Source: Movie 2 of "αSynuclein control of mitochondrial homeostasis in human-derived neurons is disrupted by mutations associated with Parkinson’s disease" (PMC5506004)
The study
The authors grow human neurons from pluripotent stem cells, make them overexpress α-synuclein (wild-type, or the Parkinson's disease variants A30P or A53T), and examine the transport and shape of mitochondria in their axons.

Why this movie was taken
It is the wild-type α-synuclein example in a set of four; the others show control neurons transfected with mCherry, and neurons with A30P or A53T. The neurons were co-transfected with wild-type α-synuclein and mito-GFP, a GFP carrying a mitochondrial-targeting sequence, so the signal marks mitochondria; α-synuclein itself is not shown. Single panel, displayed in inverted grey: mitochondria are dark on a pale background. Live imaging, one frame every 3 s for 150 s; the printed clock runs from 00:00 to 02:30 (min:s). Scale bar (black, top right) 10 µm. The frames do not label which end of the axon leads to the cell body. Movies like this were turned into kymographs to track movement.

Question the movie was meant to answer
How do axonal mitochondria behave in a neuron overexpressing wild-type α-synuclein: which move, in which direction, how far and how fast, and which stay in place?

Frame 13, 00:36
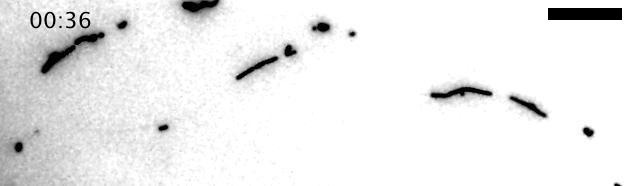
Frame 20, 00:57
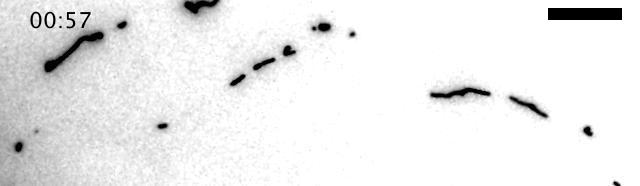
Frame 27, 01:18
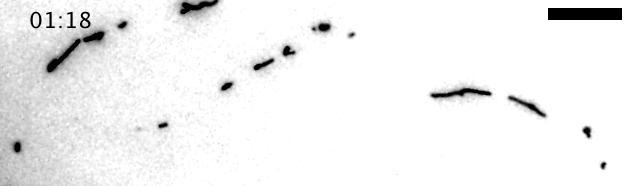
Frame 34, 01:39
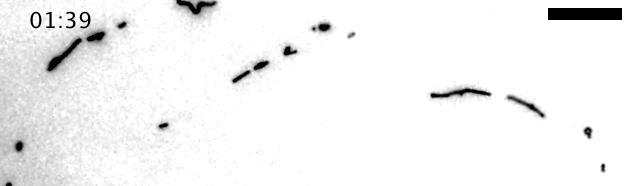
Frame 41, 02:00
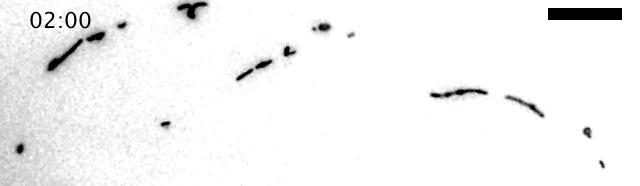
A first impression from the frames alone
Two failed excursions toward the haze precede the break, and the parent recoils afterward. Seen: the hazy-side end is drawn about 0.5-1 µm toward the haze at 00:42-00:45 and again at 01:42-01:45, and returns both times. At 02:03-02:06 a 1.8 µm end piece leaves in that same direction, and the remainder eases about 0.6 µm the other way. Inference: motors at one end may pull repeatedly against an anchor until a weak site yields, so the break is preceded by tension rather than occurring in a relaxed organelle. Fission machinery, or the parting of two abutting mitochondria, could also be responsible.

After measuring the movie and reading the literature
Mitochondrion slides and returns, then sheds its end
One long mitochondrion in a human axon slid toward one side and back three times before a small end piece ran off that way, but the gap opened when the organelle was at its shortest, so the images do not show it being stretched until it snapped.

What the movie cannot test comes first: it has no marker for motors, fission proteins or matrix continuity, so the cause stays open. It shows one break in one organelle.

The movement is real but was only partly described. Before dividing, the mitochondrion shifts toward the hazy side three times, not two, by 1.0, 1.2 and 0.7 µm, and that end returns each time. Quiet-period scatter is about 0.06 µm, and reference objects stay steady. The opposite end moves the same way by 0.4-0.9 µm. This is mostly sliding, with a few tenths of a micrometre of stretch.

A tension account predicts a long organelle with its end displaced when it gives way. In this break the reverse is seen. Traced length falls from 8.5 to 7.4 µm, below the 8.1 µm baseline. The shortening holds at four thresholds, while the neighbouring mitochondrion keeps its length at the three where it can be measured. The neck deepens during this shortening, and the gap is nearly open with the end at rest; only in the next frame does the piece run. A pull shorter than 3 s cannot be excluded.

The same site thinned once before, 96 s earlier, and recovered, so a weak junction is plausible. Against that, neck depth does not clearly follow length, the largest excursion necked it only mildly, and saturation hides early detail. It may be a constriction in one organelle or contact between two. A mid-axon pair that parts and closes makes the second credible.

One of three other movies repeats the order: an A30P piece emerges and withdraws twice, then leaves. So 2 of 2 end-piece departures I recognised followed returning excursions. But end movements are also flagged in 9 of 17 regions without such a departure, some of them contaminated by passing neighbours or fading. Prediction is not shown.

The remainder's 0.66 µm shift is confirmed, but it ends at its earlier resting place. 'Recoil' is one reading; an ordinary slide back is another.

The source's WT kymograph already plots the spikes and the departing piece; the passages read and Fig. S4 do not discuss them. The nearest opened paper, PMC10998583, shows pulled mitochondrial tubules that retract or detach. What remains new is a single axonal example in which the gap opened at minimum length. Photoactivated matrix, an outer-membrane label and Drp1 at sub-second rates, over many axons, would decide.

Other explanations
1. First reader's tension reading: pulling against an anchor until a weak site yields (about 15%). For: excursions on the side of departure, small lengthening, remainder's later 0.66 µm shift. Against, 1 of 1 break: far end travels too; length is at its minimum when the gap opens (all four thresholds); the pulled end is at rest. A pull shorter than 3 s is not excluded.
2. Chance order: excursions are ordinary jitter unrelated to the break (about 8%). For: end movements flagged in 9 of 17 regions without end-piece departure, though contaminated. Against: same side as departure here and in A30P.
3. Drift, focus or display artefact (about 2%). Against: reference objects and neighbour length stay steady.
Pearling before division is a variant of the one-organelle version: several dim gaps in frames 38-42, which fading out of saturation could also reveal.

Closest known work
Nearest: PMC10998583 (opened, passages). Motor-pulled mitochondrial tubules retract or detach; 19.5% of tubulations ended in fission, the rest in retrieval; sustained force promotes fission more than transient. Same: failed protrusions beside eventual detachment. Differs: cell lines and a long thin tubule; here one axonal organelle, no long tubule, break at minimum length. Left as new: only that single ordering.
PMC4705540 (opened, passages): fly axons, 27 of 35 fusion/fission events between stationary and moving mitochondria. Differs: no prior excursions in the passages read.
PMC6013701 (opened, passages): melanophore mitochondria; about 80% retract during retrograde runs. Differs: no division.
PMC9626967 (opened, one passage): review, nothing specific found.
PMC13627768 (abstract only): pearling review. PMC7478960 (abstract only): kinesin-driven tubulation.

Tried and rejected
Drift: rejected. Shortening as a fading artefact: rejected at thresholds 60-128 with the neighbour as control; a further end-by-end half-maximum check did not run because the script stopped. Excursion surveys: contaminated, no rate claimed. 'Ring' reference failed and was discarded. Neck against length: not significant. Literature searches: no direct match found. Photoactivation, Drp1 and motor tests cannot be done here.

